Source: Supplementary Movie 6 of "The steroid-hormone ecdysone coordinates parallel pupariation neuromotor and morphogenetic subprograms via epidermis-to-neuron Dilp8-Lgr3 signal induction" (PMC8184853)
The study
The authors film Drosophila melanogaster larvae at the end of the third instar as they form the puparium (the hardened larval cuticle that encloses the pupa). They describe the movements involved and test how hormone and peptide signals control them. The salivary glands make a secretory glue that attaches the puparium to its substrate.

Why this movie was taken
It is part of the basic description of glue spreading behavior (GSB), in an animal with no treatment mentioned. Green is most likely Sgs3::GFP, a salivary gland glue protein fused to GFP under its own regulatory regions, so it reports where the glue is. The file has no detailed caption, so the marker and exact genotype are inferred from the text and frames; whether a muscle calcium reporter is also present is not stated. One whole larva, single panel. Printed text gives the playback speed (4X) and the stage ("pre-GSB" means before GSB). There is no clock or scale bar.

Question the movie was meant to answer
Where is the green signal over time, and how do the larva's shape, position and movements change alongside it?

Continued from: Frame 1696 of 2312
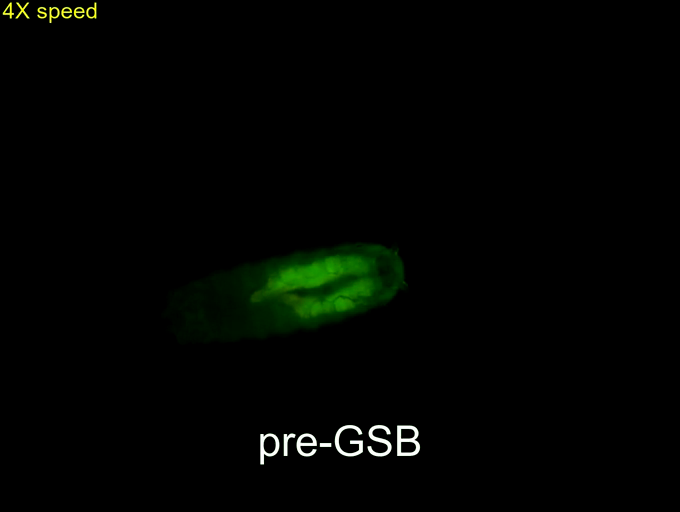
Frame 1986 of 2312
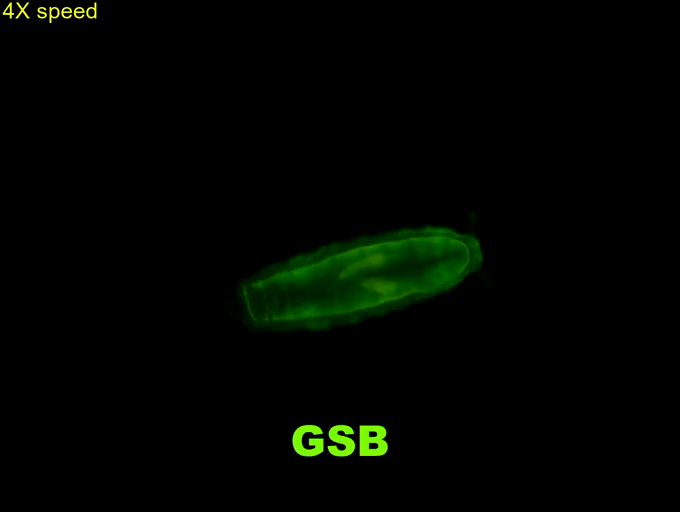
The larva expels most of its glue in this interval and begins spreading it. After one more weak bout and a pause, muscle signal rises from the head end and then stays high along the front half while the rear remains much dimmer. The head draws back. This sustained, anterior-weighted contraction differs from the earlier whole-body ones and probably squeezes the front of the body around the glands.

Glue appears at the head end near frame 1817, about ten frames after this activation starts. A bright outline then runs back along one flank to near the tail and along the other by 1829, while the glands collapse to about a third of their bright area within some 30 frames. The outline is probably the edge of a Sgs3::GFP film between body and substrate; in other work the film is thickest at the edge of the contact area (PMC9409817).

The motor pattern then becomes rhythmic. Paired bands light the mid-body flanks and then the front, at first about every 12 frames, and they start progressively farther back. The later bands clearly travel forward, with weaker signal sometimes drifting rearward between them, as in reports of waves running both ways from an anterior abdominal segment (PMC9409817). The larva advances about a quarter of its length and lengthens again, and the rounded front of the film swings between the head end and a place behind it, where it lies now.

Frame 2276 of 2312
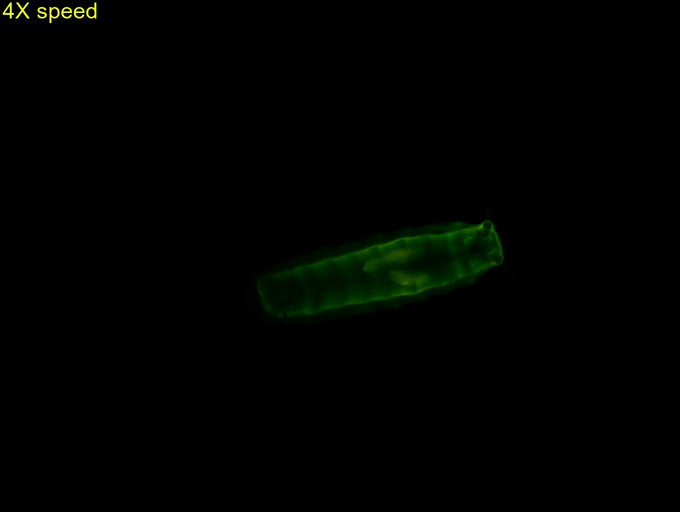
The larva continues spreading and ends this stretch with the glue outline reaching its blunt head end, while its body wall quiets. A forward wave early on is followed by less regular activity. Twice, near frames 2037–2049 and 2193–2209, the whole wall lights up to the tail, more weakly the second time, while between and after these a patch on one anterior flank flares repeatedly. Whole-body activation therefore returns during spreading, though it expels little more glue: the remaining gland patches hardly change.

After about frame 2210 the wall dims quickly and the body narrows. The rounded glue front, which had already touched the head briefly, gives way to an outline following the squared head, with bright rings at the corners that are probably glue-coated anterior spiracles. Anterior muscles probably pull the head in, bringing the front segments into the coated area.

The larva also advances by about another tenth of its length, mostly before frame 2050, and its outline moves with it, leaving no visible trail. The glue had therefore probably not yet fixed the body, and the outline may partly mark where the coated underside touches the substrate. The near-standstill later could mean that forward drive ends or that the glue begins to hold. The final quiet could be the end of spreading or a pause.

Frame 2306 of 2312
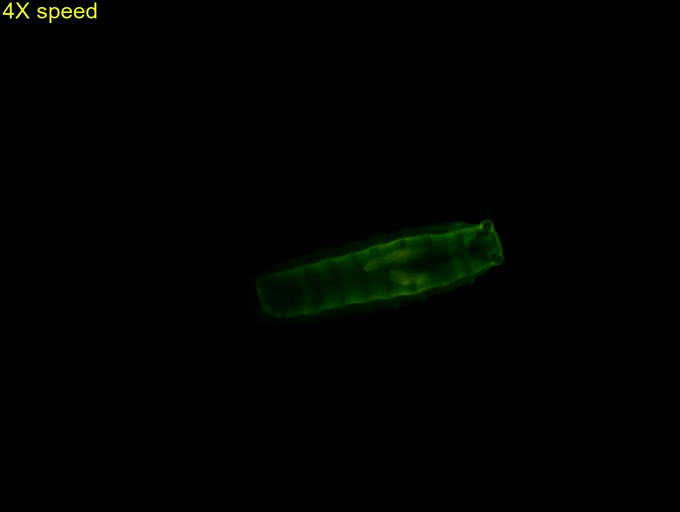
The larva stays motionless, with its head withdrawn and the glue still spread around its body outline. No new patch of wall signal appears, the faint signal between segments is essentially unchanged, and neither the tail nor the head visibly moves. The body-wall muscles are therefore at rest, or hold only a steady low tone.

The outline around the trunk, squared head and probable spiracles persists while the muscles are quiet. This supports glue on the surface rather than muscle calcium as its main source, though cuticle autofluorescence could contribute. The shrunken gland patches stay nearly as bright, so no further expulsion is visible; they are probably leftover secretion.

The interval is too short to tell the end of spreading from a pause. With the body not moving, it also cannot show whether the glue has begun to set or hold the animal.

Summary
Salivary glands store secretory glue, most likely marked by Sgs3::GFP, and the larva must expel it and spread it under its body before it sets. Body-wall muscles working against the fluid-filled body cavity probably supply the force. There is no clock, so times are frame numbers.

Before GSB, the larva kept its glue through three strong whole-body contractions and a weaker fourth, in progress or just ended at frames 56–126, 436, 846 and 1136. Wall signal rose, the head jutted out and then withdrew, the body shortened, and length partly recovered after the signal fell. Resting length fell by about 10% over this phase, mostly because the head end drew in. Wall signal fits a muscle calcium reporter, though none is confirmed; a companion larva without gland signal shows similar flashes. Weaker activations, starting at the head, came between these (266, 601) and afterward (1276–1760).

From about frame 1809 a sustained, anterior-weighted contraction set in. Glue appeared at the head by 1817, a bright outline ran back to near the tail by 1829, and the glands shrank to about a third of their bright area by 1850. Rhythmic bands of wall activity then accompanied spreading and forward movement. The outline followed the squared head by about 2250, and the larva was motionless at 2306.

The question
The movie largely answers it. Glue signal stays in two full glands throughout pre-GSB (1–1800), while the body repeatedly shortens, partly re-extends almost in place and becomes more compact. Expulsion is resolved between about 1817 and 1850: it coincides with high activity in the front half, a much dimmer rear and a withdrawing head, not with the whole-body contractions seen before. Glue then outlines the underside and persists there to the end.

During spreading, bands light the mid-body and then the front, starting progressively farther back, and the later ones clearly travel forward. The larva advances by about a third of its length, mostly before 2050, and re-lengthens to nearly its starting length; it narrows only near the end. Whole-body activation returns near 2045 and 2200 without much further gland emptying.

The coincidence does not prove that the anterior contraction drives the glue out. Changing wall signal is probably muscle calcium and should not be read as glue.

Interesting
First, activity that starts at the head sometimes recruits a full contraction (1136) and sometimes fades (601) or gives a weaker one without the head jutting out (1276–1401). Motor output may be graded, with anterior circuits the most excitable. I am fairly sure of the order, less of the cause. Imaging calcium in motor neurons and muscles together, and silencing anterior segments, would test it.

Second, the strongest contractions leave the glands full, while a later one confined mostly to the front accompanies their emptying. Local squeezing may matter more than overall pressure, or a closed duct, unfinished exocytosis or glue viscosity could hold the secretion back until then. I am confident of the timing but only guessing at the mechanism. Silencing anterior muscles just before expulsion, imaging granules and lumen, and measuring pressure could separate these.

Third, the outline lies inside the dimmer body margin and moves with the creeping larva (1861–2050), leaving no visible trail. Fresh glue may cling to cuticle and stay fluid while spreading. A companion larva with bright glands shows a similar outline spreading back from a drop at the mouth, which supports glue. I am moderately sure, since the outline could partly mark contact with the substrate. Fluorescent beads on the substrate, a side view and timed detachment-force measurements would test this.

